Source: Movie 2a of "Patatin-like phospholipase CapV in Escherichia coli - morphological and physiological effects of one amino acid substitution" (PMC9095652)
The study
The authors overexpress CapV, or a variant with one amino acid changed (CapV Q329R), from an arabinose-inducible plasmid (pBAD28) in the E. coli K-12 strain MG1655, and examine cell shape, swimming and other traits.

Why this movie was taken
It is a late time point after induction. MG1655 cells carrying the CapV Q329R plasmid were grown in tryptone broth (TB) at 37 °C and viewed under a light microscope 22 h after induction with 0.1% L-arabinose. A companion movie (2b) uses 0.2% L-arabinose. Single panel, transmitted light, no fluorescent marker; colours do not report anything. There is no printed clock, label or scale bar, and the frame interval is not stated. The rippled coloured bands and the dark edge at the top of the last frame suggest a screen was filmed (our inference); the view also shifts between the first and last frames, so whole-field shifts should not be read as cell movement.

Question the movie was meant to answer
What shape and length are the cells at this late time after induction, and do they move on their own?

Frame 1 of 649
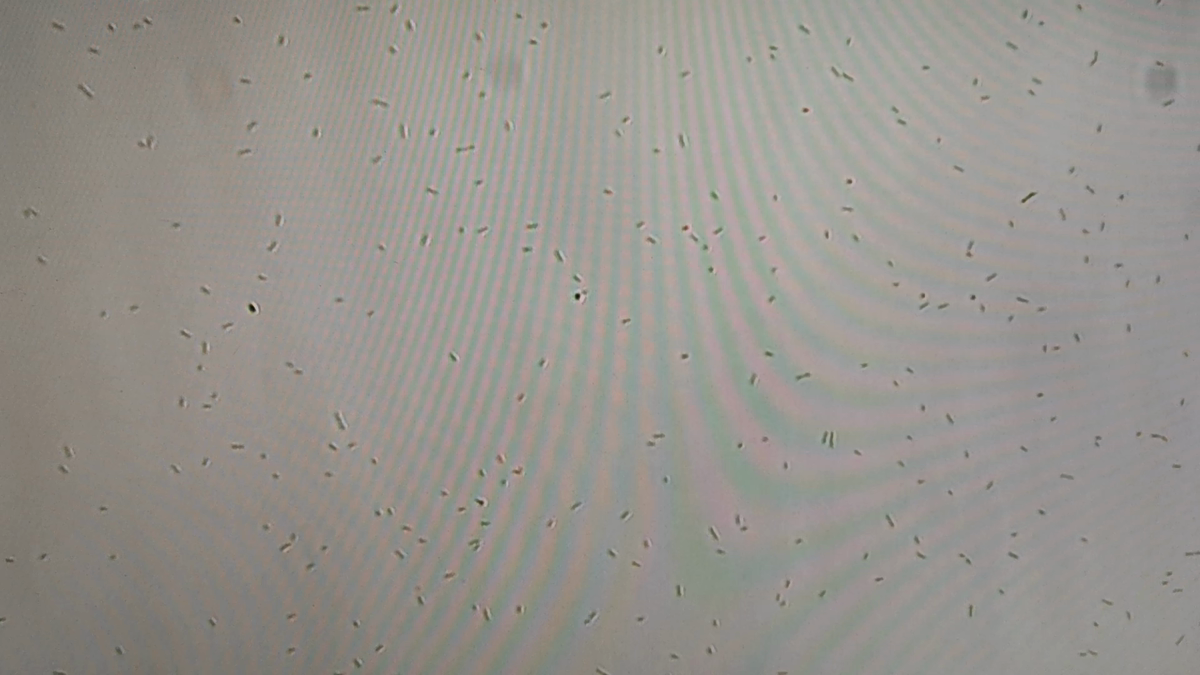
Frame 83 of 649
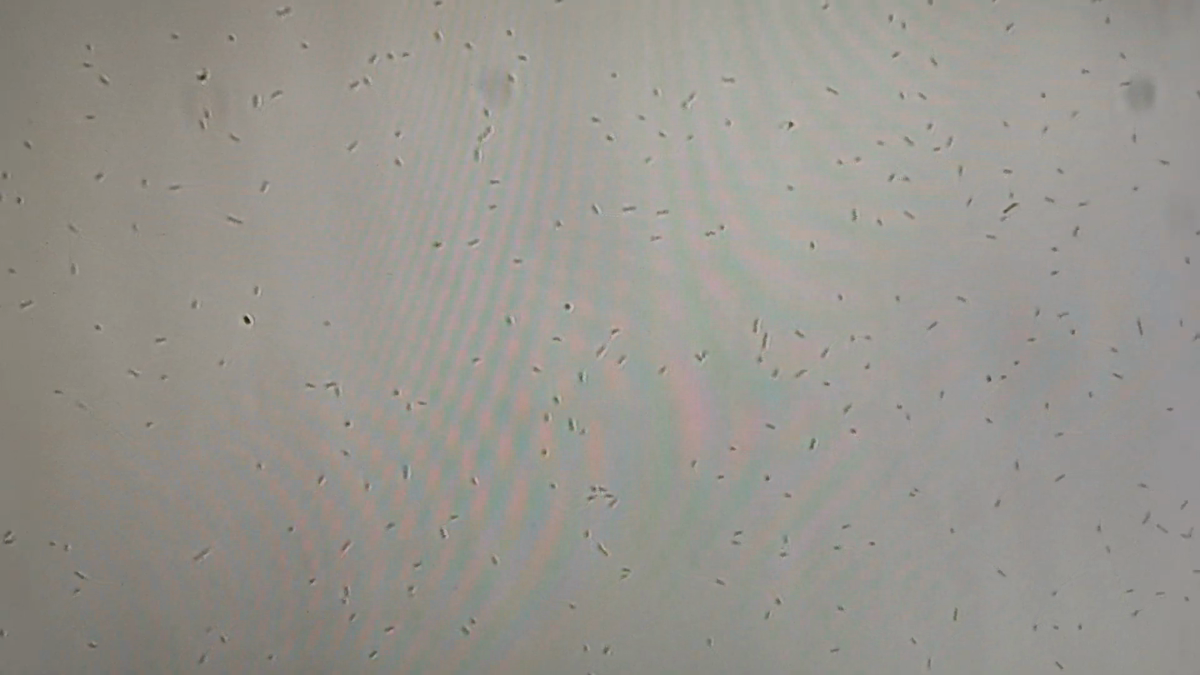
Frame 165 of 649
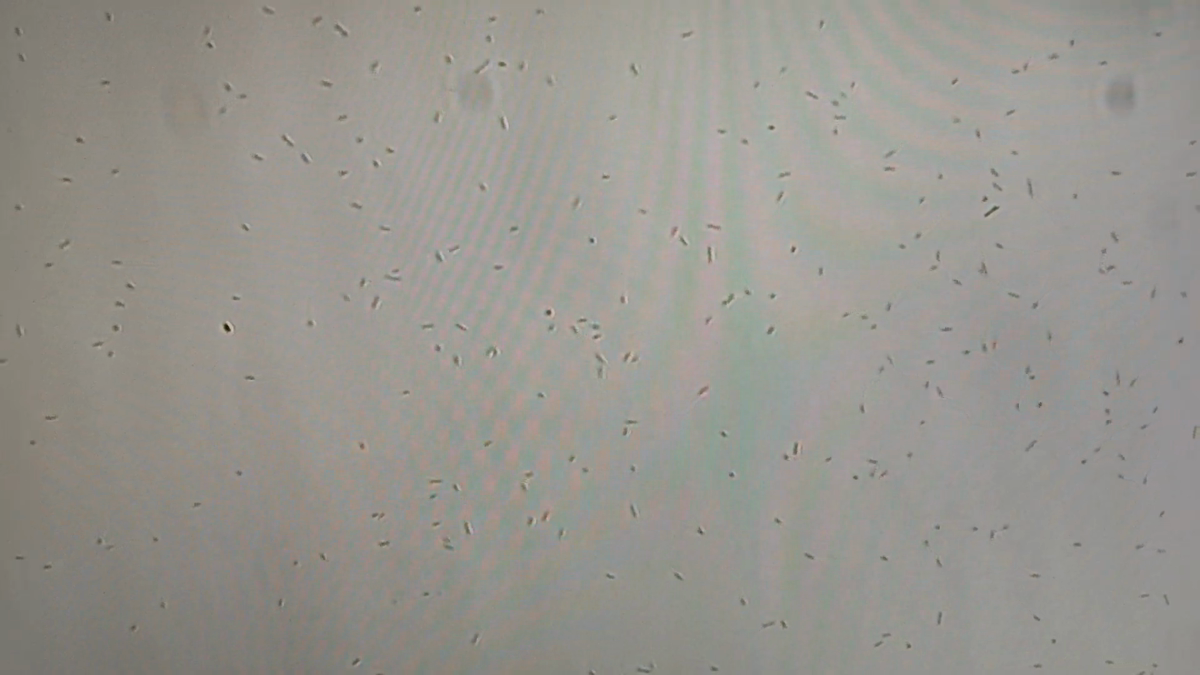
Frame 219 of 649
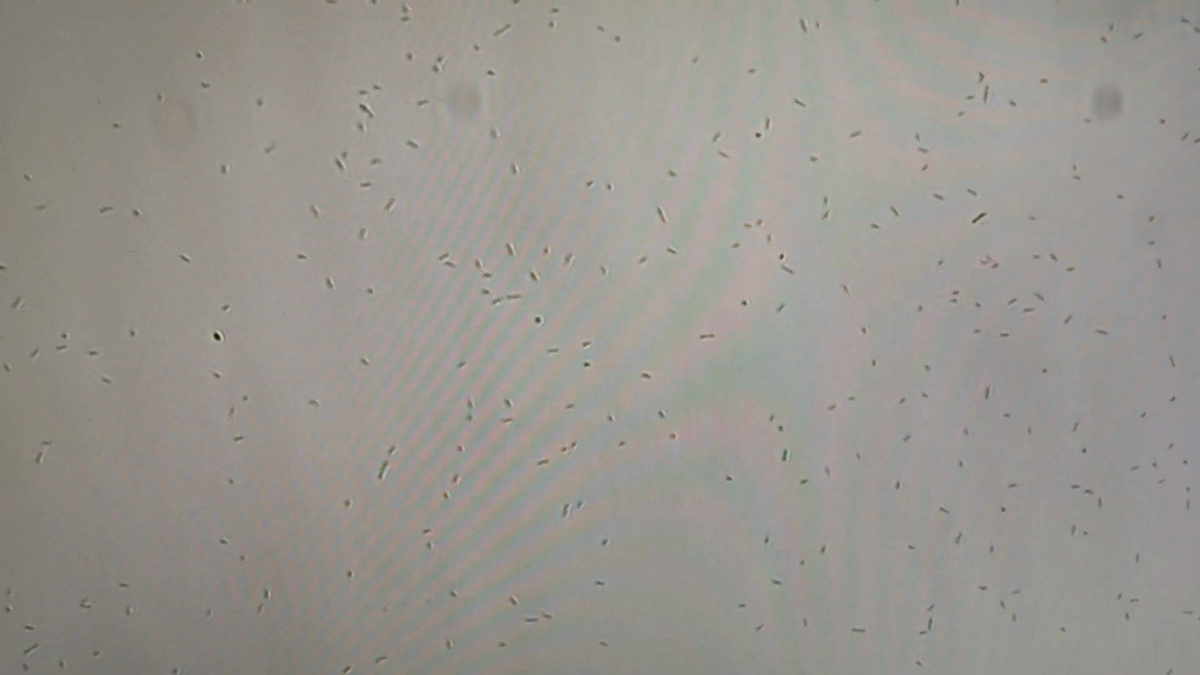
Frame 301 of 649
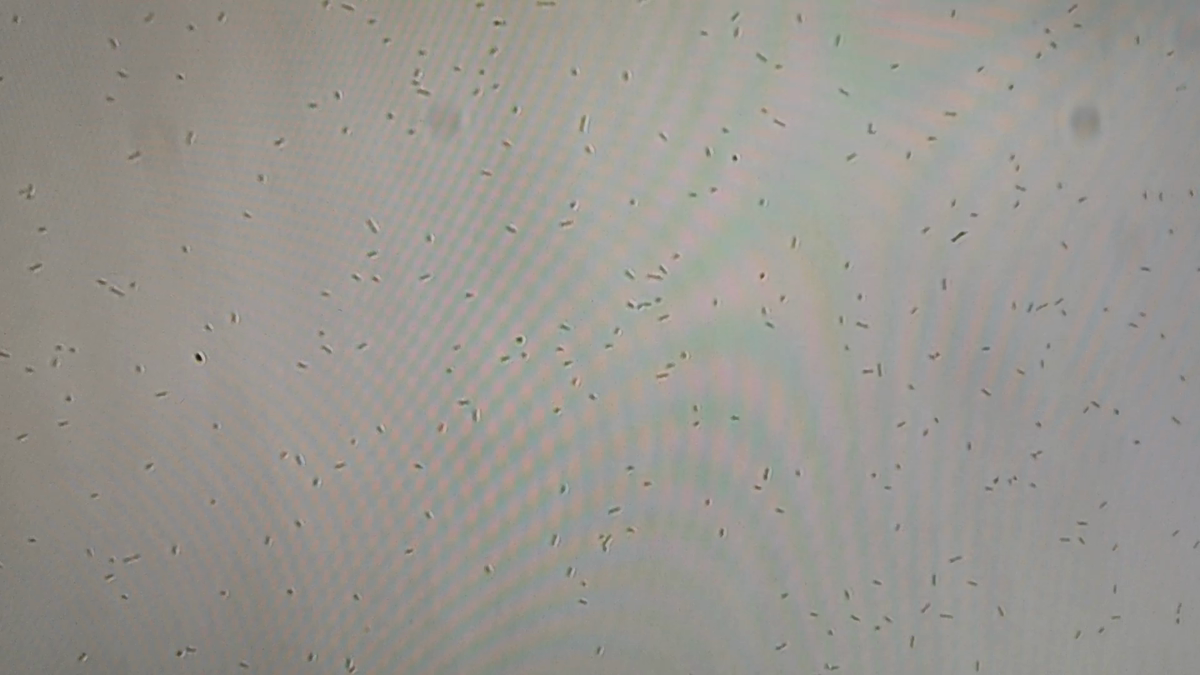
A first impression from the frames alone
Nearly all cells are short single rods at 22 h, although the variant is known for making filaments. Frames: single short rods dominate throughout, a few are about two to three times as long, and no long filament appears in either population. Knowledge: expression of CapV Q329R is linked to filamentation, and MG1655 can metabolise arabinose. Inference: division has resumed in former filaments as inducer ran down, or short cells that lost or mutated the plasmid have outgrown them; reductive division in stationary phase could add to either. The movie shows only the end state and cannot separate these.

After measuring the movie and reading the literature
Short rods at 22 h: already reported
The bacteria in this movie are almost all short, swimming rods, as the paper itself reports for 22 h, but three of the five other posted movie files opened do not match their labels, so the file alone does not prove which strain or time it shows.

What could not be tested comes first. No lineage, arabinose level, CapV level or plasmid status is available, the file's identity cannot be confirmed, and the companion movie that should show the dose contrast came out against it as posted.

The observation itself holds. In a 10-frame sample, 90 of 2695 detections exceed twice the median length, 2 exceed three times and none five times. The populations before and after fluid sweeps through the field agree: medians 7.9 and 7.7 px. The longest objects from a cruder threshold are lens dirt, moire and the frame edge. The same method finds filaments in the file labelled 1f, up to 368 px. The rods move: 85 of 879 are stationary over 16 frames, and swim tracks are visible. This covers one field on one slide.

It is the paper's own result. The text says short motile rods dominated again after 22 h with 0.1% arabinose and proposes that filaments restart division when arabinose is depleted. Fig. 2 supports this with filaments persisting at 0.2% and short cells reappearing in arabinose-free medium. Return of filaments to rods after loss of inducer is also known from ftsZ knockdown (PMC6133276). But Fig. 6 shows half the cells dead at 6 h and a dip then regrowth of optical density, which fits outgrowth of survivors as well. Neither paper nor movie separates the two in what I read.

Several files disagree with their labels. The file labelled 2b (0.2%) should show non-motile filaments. It shows short rods, 8 of 4861 over three times the median, and 682 of 1568 stationary, so more than half moved. The file labelled 1c (Q329R, 4 h) is dominated by short rods where Fig. 2 shows filaments; some moire-affected detections there are unresolved. The file labelled 1b is a seven-frame red-fluorescence series fitting Movie S3. So 3 of 5 other files opened conflict with their labels. The main file fits its label, yet its length distribution is close in shape to the file labelled vector control (p99/median 2.41 and 2.51), and it lacks the long tail plotted in Fig. 2b. It could be a control. Five labels were never opened, so the true order is unknown.

Hence this movie alone cannot support recovery from filamentation, and the posted 2a/2b pair does not show the contrast the text cites it for; that rests on Fig. 2a. A file mix-up seems likelier than reversion at 0.2% (inference). The first step is to ask the authors for the file order. As biology, interest is low.

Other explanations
1) File mix-up: this file is another sample, such as vector or wild-type CapV. For: 3 of 5 other files opened conflict with their labels (1b fluorescence; 1c short rods; 2b short motile rods); length distribution like the file labelled vector control. Against: 1f, 1d and this file fit their labels. About 0.45. Correct order unresolved.
2) Outgrowth of cells that never filamented, or lost or mutated the plasmid. For: Fig. 6 death at 6 h, optical density dip then regrowth. Against: long segmented cells among short ones at 22 h in Fig. 2a, and short cells beside a filament in Fig. 2c, neither of which is a lineage. About 0.3 as main cause, possibly together with resumed division.
3) Stationary-phase reductive division alone. Does not explain filaments persisting at 0.2% in Fig. 2a. About 0.1 as sole cause. Lengths cannot be compared between files without a scale.
4) Sampling: filaments settled or outside the field. Both populations over this spot agree; sediment and other fields were not seen. About 0.1.
Rival 1 concerns the file and can hold together with any of the others.

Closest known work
Nearest: PMC9095652 (source; opened, passages). Same observation, same proposed cause, plus 0.2% and medium-transfer tests. Nothing biological is left as new; only the label conflicts are additional.
PMC6133276 (opened, passages): E. coli filaments from inducible ftsZ knockdown return from mean 10 to 4 um within 3 h without inducers, with single-cell time-lapse. Same principle; different block, inducer removed rather than consumed.
PMC6206680 (opened, passages): pBAD24 clones that filament in 0.2% arabinose were moved overnight into glucose medium to allow division of filaments. Same promoter family; recovery is a method step, no CapV.
PMC4981707, PMC9233674 (search abstracts only, not opened): reversible filamentation in uropathogenic E. coli.

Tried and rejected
Background-subtraction segmentation was misled by moire (false objects over 1000 px in 1c) and replaced by a high-pass version. In 1c that still leaves 43 of 5523 over 3x and 10 over 5x the median; these were not cropped one by one, and moire is strong in that file, so a few long objects there are not excluded, but no filament field like 1f is seen. Nearest-neighbour tracking gave no output. An .avi file was opened to look for the missing filament movies; it was fluorescence and did not locate them. Files labelled 1a, 1e, 3a-c were not opened (five-movie limit). Absolute lengths were not compared between files (no scale bar).

